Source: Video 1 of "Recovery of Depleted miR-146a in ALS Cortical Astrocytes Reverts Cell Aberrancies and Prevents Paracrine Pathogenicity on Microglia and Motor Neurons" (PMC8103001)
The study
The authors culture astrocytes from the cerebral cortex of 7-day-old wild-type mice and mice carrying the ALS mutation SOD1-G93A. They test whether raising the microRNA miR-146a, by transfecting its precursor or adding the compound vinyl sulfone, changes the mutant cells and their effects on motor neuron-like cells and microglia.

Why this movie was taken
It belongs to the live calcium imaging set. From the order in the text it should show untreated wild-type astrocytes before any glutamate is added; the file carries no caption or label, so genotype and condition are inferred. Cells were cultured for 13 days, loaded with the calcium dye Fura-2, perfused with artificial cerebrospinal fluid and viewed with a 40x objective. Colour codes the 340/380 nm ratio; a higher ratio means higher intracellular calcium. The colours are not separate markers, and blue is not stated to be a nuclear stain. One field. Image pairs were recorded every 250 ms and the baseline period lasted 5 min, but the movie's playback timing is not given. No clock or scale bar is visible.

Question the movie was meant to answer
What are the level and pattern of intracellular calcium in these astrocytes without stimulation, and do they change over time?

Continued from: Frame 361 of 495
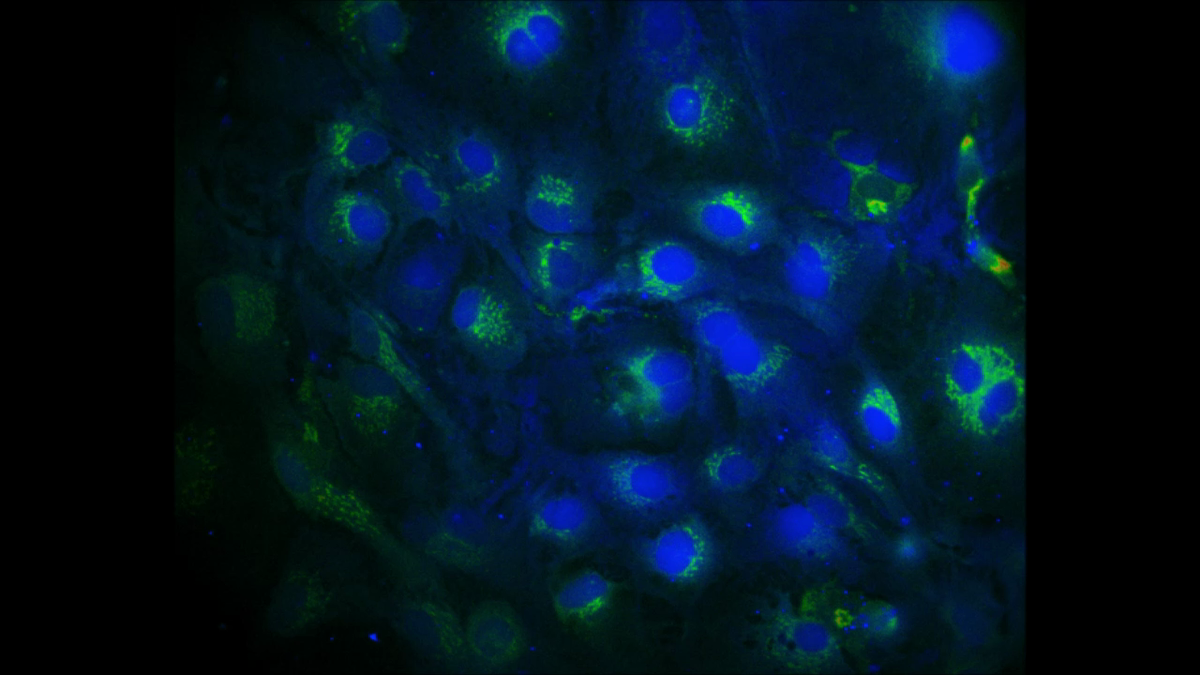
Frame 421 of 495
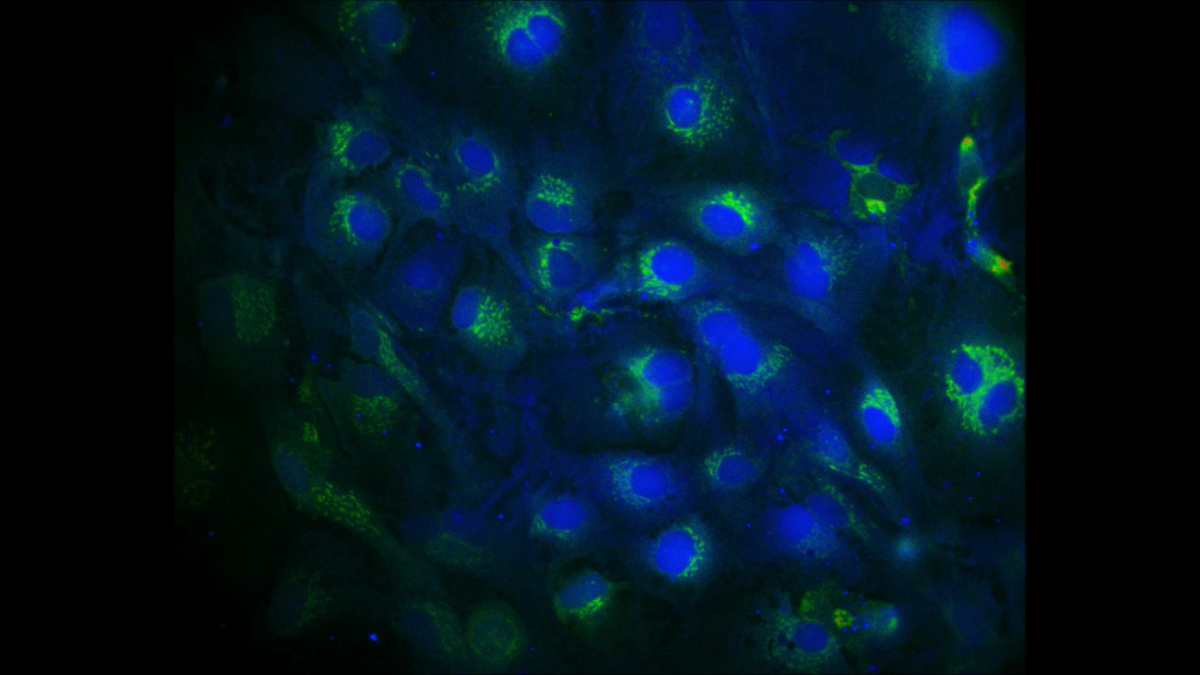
Another astrocyte is now firing: the compact, round cell at the margin of the field has risen through its soma together with its nuclear region. It had drifted up only slightly before, climbed a little at frame 406 and is clearly raised at frame 421. Cytosolic calcium would rise in soma and nucleus together like this, and the gradual climb contrasts with the first astrocyte, which went from rest to its high state between two recorded pictures. Slow IP3-driven ER release or sustained calcium entry could both produce it; the ratio cannot tell them apart. The neighbouring astrocytes keep their low nuclei and thread pattern, and neither the first cell nor the cell with two nuclei fires again, so spontaneous events remain sparse and confined to single cells.

The branched, possibly microglial cell is extending again. The finger it had withdrawn regrows from its stub between the same two low-ratio neighbours from about frame 391, while its soma ratio stays level. The ring-shaped body also changes: granules now occupy much of its formerly low-ratio centre. That fits vesicles rearranging inside a persistent compartment, but a focus change could also fill in the ring, and engulfment remains unproven.

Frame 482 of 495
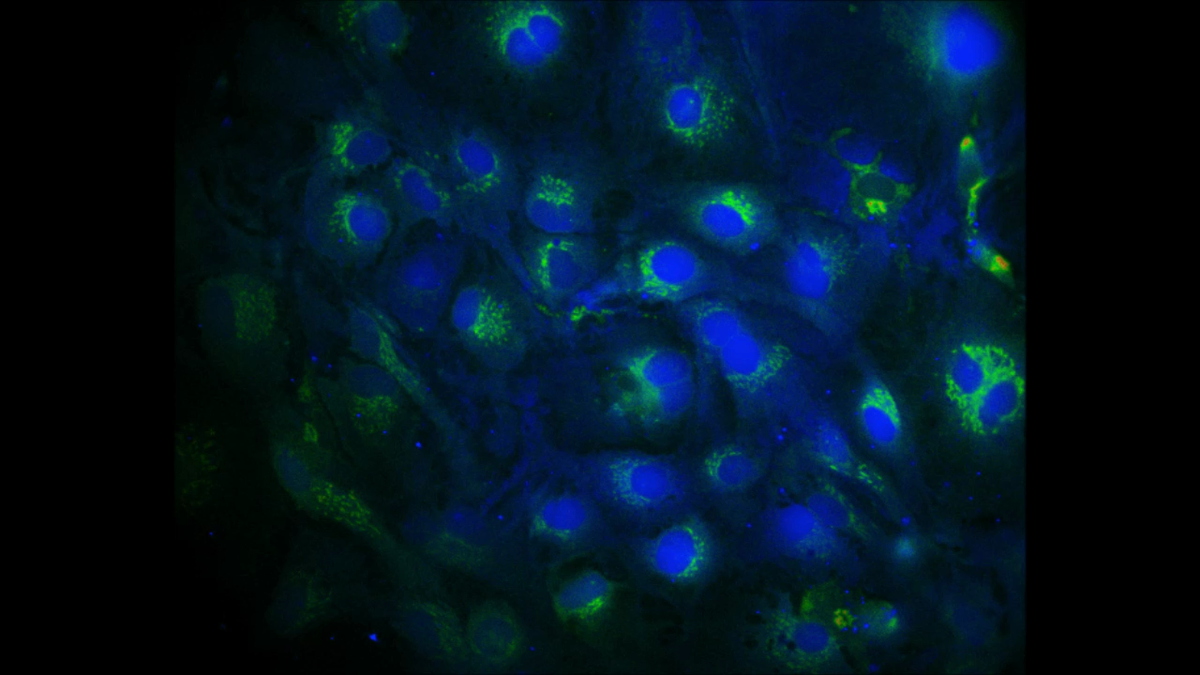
The compact, round astrocyte passes through the peak of its calcium rise and is now recovering. Its soma and nuclear region are highest in frames 436 to 465, ease by frame 466 and have come most of the way back by frame 481. This is far slower than the first astrocyte's transient, which was high for only one recorded picture, so release or entry probably continued while pumps worked against it. The adjacent astrocytes stay low, and the earlier cells do not repeat. At frame 481 a faint lift begins in the pale, elongated cytoplasm of another astrocyte, too small and too late to follow.

Of a few dozen cells, three have now shown a rise reaching the nucleus, and one sheet of thin cytoplasm has shown a smaller one, with no spread between neighbours. Calcium release without glutamate is therefore infrequent but varied in speed. The uncalibrated ratio gives no concentration.

The branched, possibly microglial cell has regrown its short finger almost to its original length, again without a somatic pulse. In the ring-shaped body the centre opens again as granules regroup toward the rim, while low-ratio particles gather at one edge of the adjacent rounded cell. Repeated opening and filling fits reversible vesicle movement or focus shifts better than progressive digestion of engulfed material.

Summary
Astrocytes keep cytosolic calcium low by pumping it out of the cell and into the ER, and can release the store in bursts through IP3 receptors. In these cells, inferred to be untreated wild-type, rest dominated but several fired on their own. One astrocyte's ratio was raised across soma and nucleus in frames 16–30, close to rest at frame 31 and fully back by frame 46. The cell with two nuclei lifted faintly from frame 286, peaked at 301–315 and was back at its earlier level by frame 346. A sheet of thin cytoplasm elsewhere rose only in frames 316–330. A compact, round astrocyte climbed slowly from about frame 406, peaked at 436–465 and had largely recovered by frame 481. None visibly spread or repeated, so each was probably local ER release, with calcium entry or ATP as alternatives. Perinuclear granules and threads kept a high ratio throughout, which fits dye trapped in organelles. Meanwhile a branched, possibly microglial cell withdrew a short finger by frame 181 and regrew it from about frame 391, and a rounded cell beside a small ring-shaped body slowly rose in ratio.

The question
The movie answers it partly. Without glutamate, nearly all astrocytes hold a low, stable ratio in soma and nucleus, with no drift toward overload. The pattern is uneven within cells, but the high perinuclear structures probably reflect organelle-held dye. Change over time is sparse and unsynchronised: three rises that reached the nucleus, one smaller rise in thin cytoplasm, and a possible one in a cell cut off by the field edge. Their time courses differ, from one recorded picture to about six. The movie holds 33 recorded pictures, each shown for about 15 frames. If they span the 5-minute baseline evenly, each is about 9 s, but that is a guess, so event durations and rates remain open, as do brief signals between pictures. Another recording from the paper shows the same field, apparently later, with many more cells rising in its second half, probably after glutamate; the quiet here is therefore not a failure of the dye or the cells to respond. The ratio is uncalibrated, and one field without a label or an SOD1-G93A comparison cannot establish a genotype effect.

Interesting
First, the branched cell withdrew and regrew a finger without a visible whole-cell calcium pulse. In mouse cortex, microglial somata and processes seldom fire spontaneously, but extending processes carry the strongest local signals when neuronal activity is shifted (PMC7402678). I am sure of the movement, but unsure of the identity and of missed local signals. Iba1 and GFAP staining after imaging, with a membrane-targeted calcium sensor, would test both.

Second, the astrocytes fired at very different speeds: one was high for a single picture, another climbed and fell over about six. This may reflect regenerative ER release in the first and slower release or calcium entry in the second, but that is speculation from single events. Repeating the baseline in calcium-free medium, or with ER stores emptied, would separate them.

Third, the rounded cell's ratio rose slowly while low-ratio particles moved and the ring-shaped body beside it opened and filled. It may be a stressed or dying cell, or part of a phagocytic one; I am confident of the change but not of its cause, because focus and moving particles could contribute. Annexin V, LysoTracker and z-stacks would separate these possibilities.

